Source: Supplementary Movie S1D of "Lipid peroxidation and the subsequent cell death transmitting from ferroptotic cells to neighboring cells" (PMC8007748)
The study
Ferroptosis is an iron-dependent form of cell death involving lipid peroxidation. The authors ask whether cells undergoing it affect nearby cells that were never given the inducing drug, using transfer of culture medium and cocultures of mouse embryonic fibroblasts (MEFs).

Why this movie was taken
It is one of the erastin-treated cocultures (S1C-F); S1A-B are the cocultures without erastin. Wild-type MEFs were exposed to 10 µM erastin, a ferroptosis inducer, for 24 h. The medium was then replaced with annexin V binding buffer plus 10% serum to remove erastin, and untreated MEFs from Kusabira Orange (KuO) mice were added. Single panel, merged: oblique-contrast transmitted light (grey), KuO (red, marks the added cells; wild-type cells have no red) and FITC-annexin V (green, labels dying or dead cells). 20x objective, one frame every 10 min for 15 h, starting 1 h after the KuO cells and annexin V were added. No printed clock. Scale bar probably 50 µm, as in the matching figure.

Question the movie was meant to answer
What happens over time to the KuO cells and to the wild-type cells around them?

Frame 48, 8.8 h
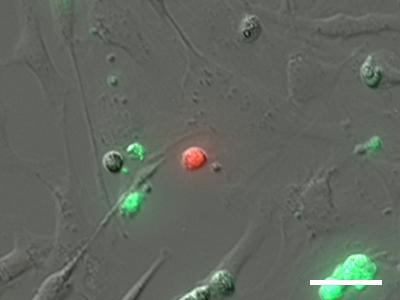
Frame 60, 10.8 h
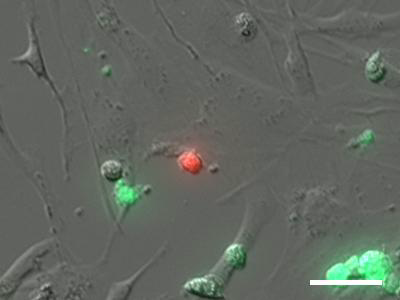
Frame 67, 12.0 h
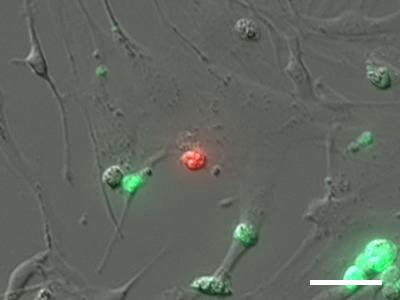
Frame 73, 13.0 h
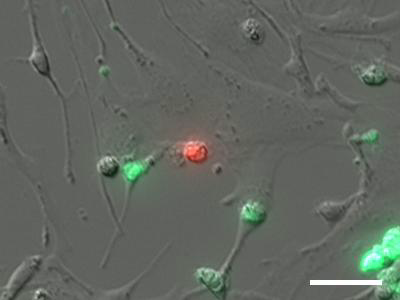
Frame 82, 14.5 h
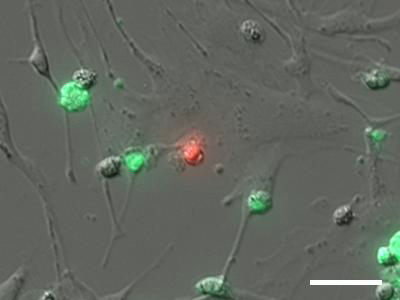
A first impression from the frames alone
Two annexin-positive bodies separate steadily along a taut process, as if carried by or belonging to a migrating cell. Seen: the bodies are close together at about 9 h, then move apart to roughly 45 µm by 12 h and 70 µm by 14 h, and then stop. The leading body sits at the base of a faint fan-shaped sheet, trails a thinning unlabelled strand, and gains annexin while it moves. Free corpses here jump tens of micrometres in one frame, so this smooth movement over hours is not drift. Inference: a living MEF may be hauling corpses on its dorsal surface. The more striking option is that the leading body is the thick part of one living, spread cell that exposes phosphatidylserine yet still migrates, with the second body stuck to its tail. Established: phosphatidylserine exposure can be reversible in cells that survive.

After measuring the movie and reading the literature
Living fibroblasts probably haul dead cells around
In a culture where some fibroblasts are dying, one dead-looking, annexin-labelled body glides about 70 micrometres with a spread cell while a second stays behind, most likely because a living fibroblast is carrying it, as one event in each of two sister movies shows more clearly.

Two annexin-binding bodies enter from the bottom of the field with a broad, unlabelled ribbon of cell. From 8.5 to 16 h one glides 60-71 µm with the ribbon, depending on the marker used, while the other stays within 8 µm of its place. Their separation grows from 24 µm at 9.5 h to 43 µm at 12 h and 67 µm at 14 h, then almost halts. No step exceeds 4.3 µm in ten minutes, and the stage does not drift with a trend. The link between them narrows to a strand about 5 µm wide. The leading body's annexin signal rises 2.3-fold, then levels off; three of three other bodies show no such rise, although the rear body does. The observation is right, with one correction: only one body moves.

What moves it? The deciding tests, a live nuclear dye with z-stacks and a viability dye, are not available. In this movie alone two pictures fit: a separate spread cell carries a corpse, or the body is the rounded soma of the spread cell itself. Averaged images show granules ahead of the body and a shrinking sheet, but no second nucleus. A neighbour collapses into a round body at the same time, so a contracting, dying cell is a serious rival.

The sister movies tilt the balance, with one clear event in each of two of three erastin movies. In S1F a green body lies still for five hours; a spread, unlabelled cell reaches it, and the body is then found about 147 µm away at a faintly red KuO cell, with an unlabelled cell seen nearby without it. The track has gaps. In S1E a cell first visible beside a corpse later has it over its middle, looking just like S1D. So a corpse on a spread cell can mimic an annexin-positive cell body. One dying spread cell in S1F is labelled over its whole outline, unlike the sheet in S1D. I put carriage at 65%, a single dying cell at 22%, and a living annexin-positive migrating cell at 8%.

In the passages, figures and legends examined, the paper marks corpses only as dead, attached or nearby. Moving of corpses by non-professional cells is known: astrocytes drag dead cells in, and a neuron that pulled one in died (PMC3312890). Carriage by migrating fibroblasts in a ferroptosis coculture was not found in a limited search. The apparent passing of a corpse to a naive cell is one event, and that cell was still spread at the end, so any effect on the spread of death is untested.

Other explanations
1. One cell only, dying: the leading body is its own rounded soma drawn along its process as the cell contracts, leaving a retraction strand. About 22%. For: thick cytoplasm empties out of the segment behind the body, granules gather ahead, annexin rises then plateaus, no second nucleus, and a neighbour at right collapses into a round granular body at the same time. Against: the body is already compact, round and annexin-positive by about frame 46 yet then travels 60-71 µm; annexin is not seen over sheet or strand, whereas one dying spread cell in S1F is labelled over its whole outline.
2. One cell only, living: annexin-positive but migrating. About 8%. For: same single-cell geometry and steady advance. Against: needs label restricted to a corpse-like granular sphere; S1E and S1F show that a corpse over a spread cell looks just like this. Not excluded, as no viability dye exists.
3. Drift, flow or stage motion. Under 3%. Rear body fixed, steps at most 4.3 µm, drift has no trend.
4. Other, e.g. both bodies are halves of one torn cell. About 3%.

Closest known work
Nearest, opened at key passages: PMC3312890. In injured brain cultures, astrocyte processes adhere to dead cells, drag them to the cell body and engulf them; a neuron pulls a corpse to itself and then dies. Same: living non-professional cells attach to and move whole corpses. Differs: those astrocytes do not migrate; other cell type and death. Left as new: net carriage over tens of µm or more by fibroblasts that themselves travel, in a ferroptosis coculture (two clear events plus the probable S1D one), and one apparent hand-over to a naive cell.
Abstracts only: PMC5299216, a bead bound to a Swiss 3T3 lamellipodium is carried rearward by actin flow, which would fit a corpse held at the base of the sheet but is not net travel. PMC5712531, fibroblasts as long-known non-professional phagocytes. PMC6368547 and PMC8185102, macrophage clearance and eat-me signals in ferroptosis; neither abstract mentions carriage. PMC3610303, reversible phosphatidylserine exposure in viable cells, no migrating fibroblast.

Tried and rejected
First automatic texture tracks jumped to the rear body; overlays showed this and they were discarded, then replaced by hand-anchored tracks checked by overlay and an independent annexin centroid. Flow, drift and gain change were tested and rejected.
Measurements that went against or did not help my reading: no nucleus was resolved in the carrier, though corpses hide the carrier's centre in S1E too; the granule gap widens late instead of staying fixed; the rear body gains annexin as well; the centre corpse in S1D also shifts 34 µm without a strand. In S1F the carry phase was located in only 16 of 21 frames, with steps up to 30 µm, and path (175 µm) exceeds net (147 µm), so a wrong link is not strictly excluded, although the body sits on a spread cell in the viewed frames 37, 43 and 49. The hand-over phase has one 29 µm step and the track ends before frame 72, where the script stopped. S1C tracking was lost after frame 71 and S1E tracking includes jumps, so their speeds are not quoted.
Origin of the leading body was sought off the bottom edge in frames 10-45: a ballooned annexin-positive cell leaves there at frames 24-25, but identity cannot be linked.

